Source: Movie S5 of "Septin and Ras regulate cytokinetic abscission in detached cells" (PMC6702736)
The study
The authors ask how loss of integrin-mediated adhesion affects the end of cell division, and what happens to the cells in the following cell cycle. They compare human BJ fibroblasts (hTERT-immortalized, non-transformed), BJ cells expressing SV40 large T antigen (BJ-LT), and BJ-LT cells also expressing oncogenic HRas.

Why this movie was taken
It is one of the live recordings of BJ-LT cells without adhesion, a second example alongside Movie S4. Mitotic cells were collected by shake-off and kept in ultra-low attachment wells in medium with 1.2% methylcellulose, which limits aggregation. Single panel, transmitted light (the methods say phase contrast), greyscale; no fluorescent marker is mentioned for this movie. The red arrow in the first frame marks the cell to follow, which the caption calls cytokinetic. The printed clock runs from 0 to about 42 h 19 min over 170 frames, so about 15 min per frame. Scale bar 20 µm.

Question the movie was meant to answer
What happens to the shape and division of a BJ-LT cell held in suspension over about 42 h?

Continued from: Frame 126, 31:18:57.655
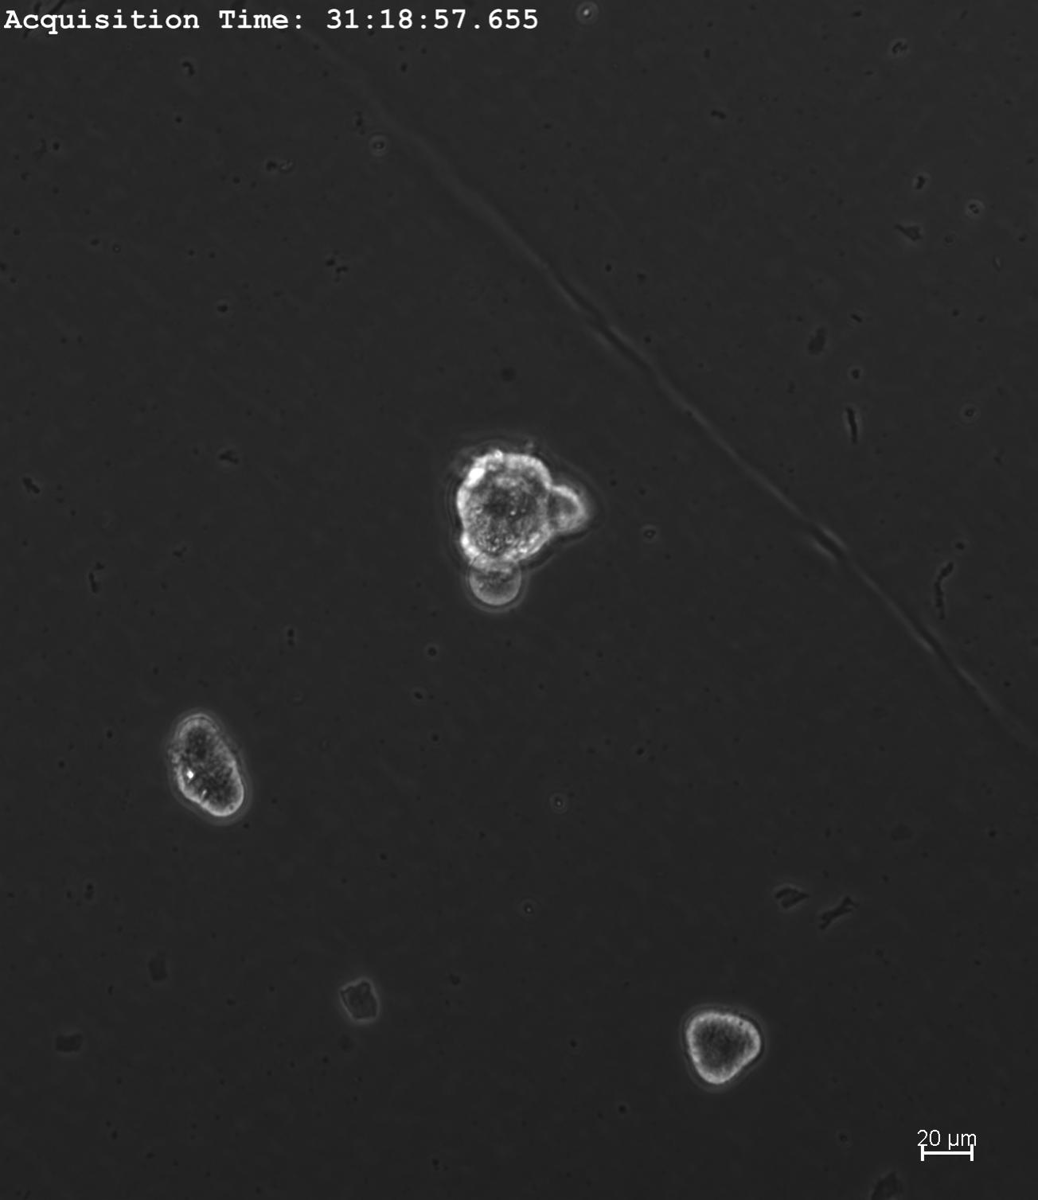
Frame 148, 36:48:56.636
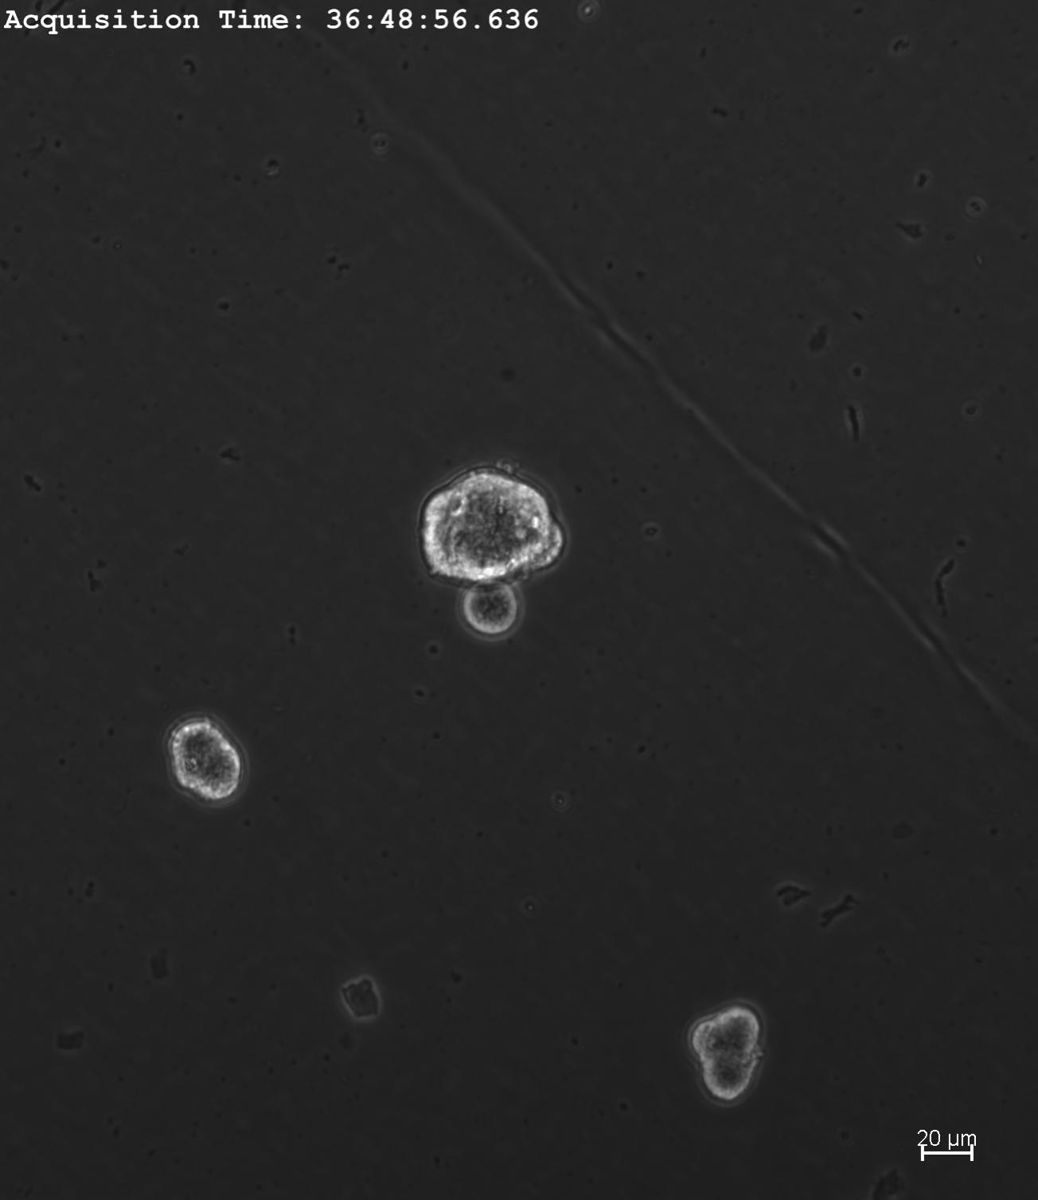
The arrowed cell now keeps more than two lobes and still does not separate. Its rounded triangle becomes three-cornered, then clefted by 33 h 04 min. An hour later rounded lobes, each only about 17 µm wide, meet at seams, with part of a third beside them. At 34 h 34 min a seam cuts off a small lobe at one end. By 35 h 04 min it is a compact oval, and it is now a notched body of about 37 by 27 µm with tiny blebs at the waist. The same arrangement of two upper lobes and one lower lobe returns between compact views, so a cluster of joined lobes pressing together and tumbling probably explains this best. That would follow a further mitosis without abscission; repeated cortical constriction of one body remains possible.

The neighbour's blebbed lobe stands out once more at 31 h 34 min, with an indentation at its base, and is gone 15 minutes later. The cell then stays one oval, shortening to about 33 by 25 µm, which supports a regressed furrow or retracted bulge. Its bright granule fades by 34 h, through breakdown or loss of focus.

The aggregate takes its cone-shaped side body into the main mass by 32 h 19 min, sheds or retracts a ragged tuft, and spreads to about 55 by 43 µm. Its other lobe rounds into a 20 µm sphere that persists for hours, so it is probably a loosely attached cell, not a bleb.

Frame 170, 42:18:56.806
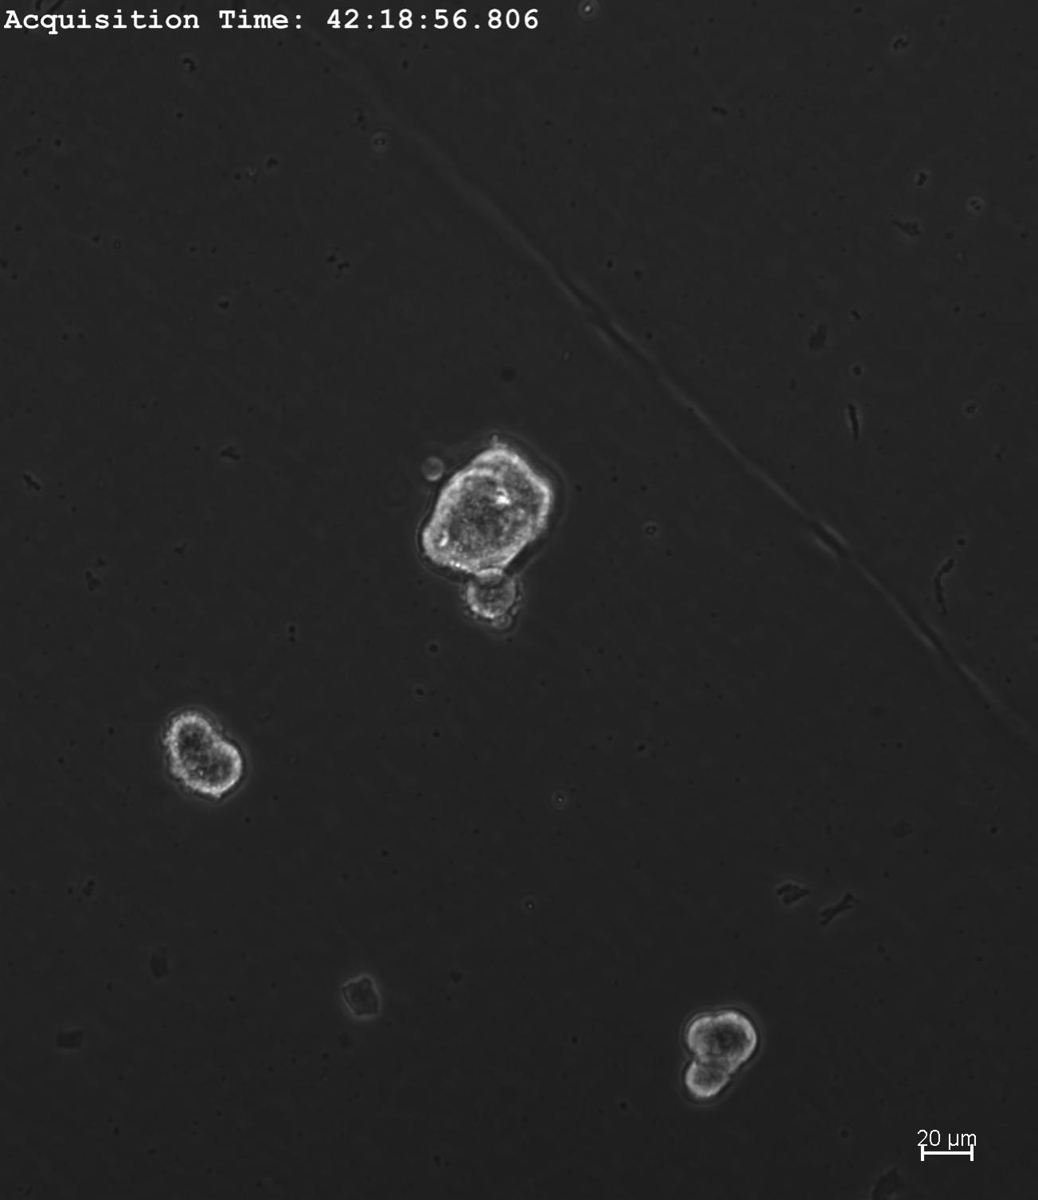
The arrowed cell ends 42 h in suspension as a cluster of joined lobes, without visibly releasing a daughter. It has three lobes at 37 h 49 min and a seamed side lobe at 38 h 34 min, then looks like a smooth teardrop an hour later. By 40 h 34 min a lobe about 15 µm wide caps a longer body, and at 41 h 04 min a round lobe hangs by a narrow neck beneath two others. The cluster opens into an L at 42 h 04 min, with three arms spanning about 42 by 34 µm, and closes to unequal lobes with a seam 15 minutes later. Such repeated returns of at least three lobes fit a multilobed cell, as other large-T fibroblasts become after mitosis without abscission in suspension (PMC3741384). Unstable cortical contraction in a shared cytoplasm remains possible; nuclei are not visible.

The neighbour acquires a flank notch and a blebbed margin, with a short seam at the notch at times but no complete division.

The aggregate extrudes a lobe that is gone by the end, when a sphere of about 10 µm lies beside it, perhaps a shed bleb. Its attached sphere stays smooth until 42 h 04 min, then is granular and blebbed 15 minutes later: probably early death, though reversible blebbing is possible.

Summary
Adherent fibroblasts usually finish division by furrowing, respreading in opposite directions and cutting the midbody bridge. The arrowed BJ-LT cell has no anchorage for the late pulling step, and in suspended BJ fibroblasts ESCRT recruitment to the midbody is also impaired (PMC5058720). Its cleft shows at 1 h 30 min and 2 h 15 min, is hidden at 3 h, and for about 20 h keeps returning between smooth views (11 h 30 min, 12 h 15 min, 15 h 30 min). A furrow that persists while the lobes press together and tumble explains this best. Real shape change occurs too: the cell opens to about 50 µm with three lobes at 20 h 34 min, and again at 26 h 04 min, then folds up each time. Later it repeatedly shows three lobes (34 h 04 min, 37 h 49 min, 41 h 04 min, 42 h 04 min). The cell does not fragment, so it probably survives. The neighbour also forms and loses lobes, while a cohesive aggregate remodels and one of its attached cells may be dying.

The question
The movie answers partly. The shape result is clear: the cell changes from two joined lobes to at least three, between compact views, and its lobes stay together (1 h 30 min, 12 h 15 min, 20 h 34 min, 26 h 04 min, 41 h 04 min, 42 h 19 min). No free daughters appear in 42 h, whereas in the study's adherent BJ-LT recording daughters respread and move apart within about an hour. A retained furrow without abscission, followed by at least one further mitosis, fits best, and matches other large-T fibroblasts, which become bi- and multilobed in suspension (PMC3741384). It is not proven here: no chromosomes are visible, and a partly constricted, shared cytoplasm with an unstable cortex could give some of these shapes.

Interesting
1. The arrowed cell probably grows without dividing. Its median outline area is about 40% larger in the last four hours than in the first nine. Confidence is moderate, because orientation and spread lobes affect area. The neighbour's change is less certain, since its small first outline was probably an end-on view. Volume imaging with a DNA marker and EdU would test growth and DNA replication.

2. The strongest elongations come about 20 and 26 h after the start, and the first coincides with a furrow in the neighbour from 19 h 45 min. Shared cycle timing would explain that, but hTERT-only BJ cells in suspension also push out round lobes and form chains, so large blebs could too. Confidence in real elongation is high, in mitosis low to moderate. Labelled histone H2B, centrosomes and myosin would separate them, as would CDK1 or ROCK inhibition.

3. The neighbour's granular, probably dying companion flattens against it at 27 h 04 min and is no longer distinct by 27 h 34 min. The neighbour may have engulfed it; confidence is low, since breakdown or concealment is possible and the granules inside the neighbour were there beforehand. Two-colour membrane labels with a lysosomal dye, plus blocking phosphatidylserine recognition, would test this.

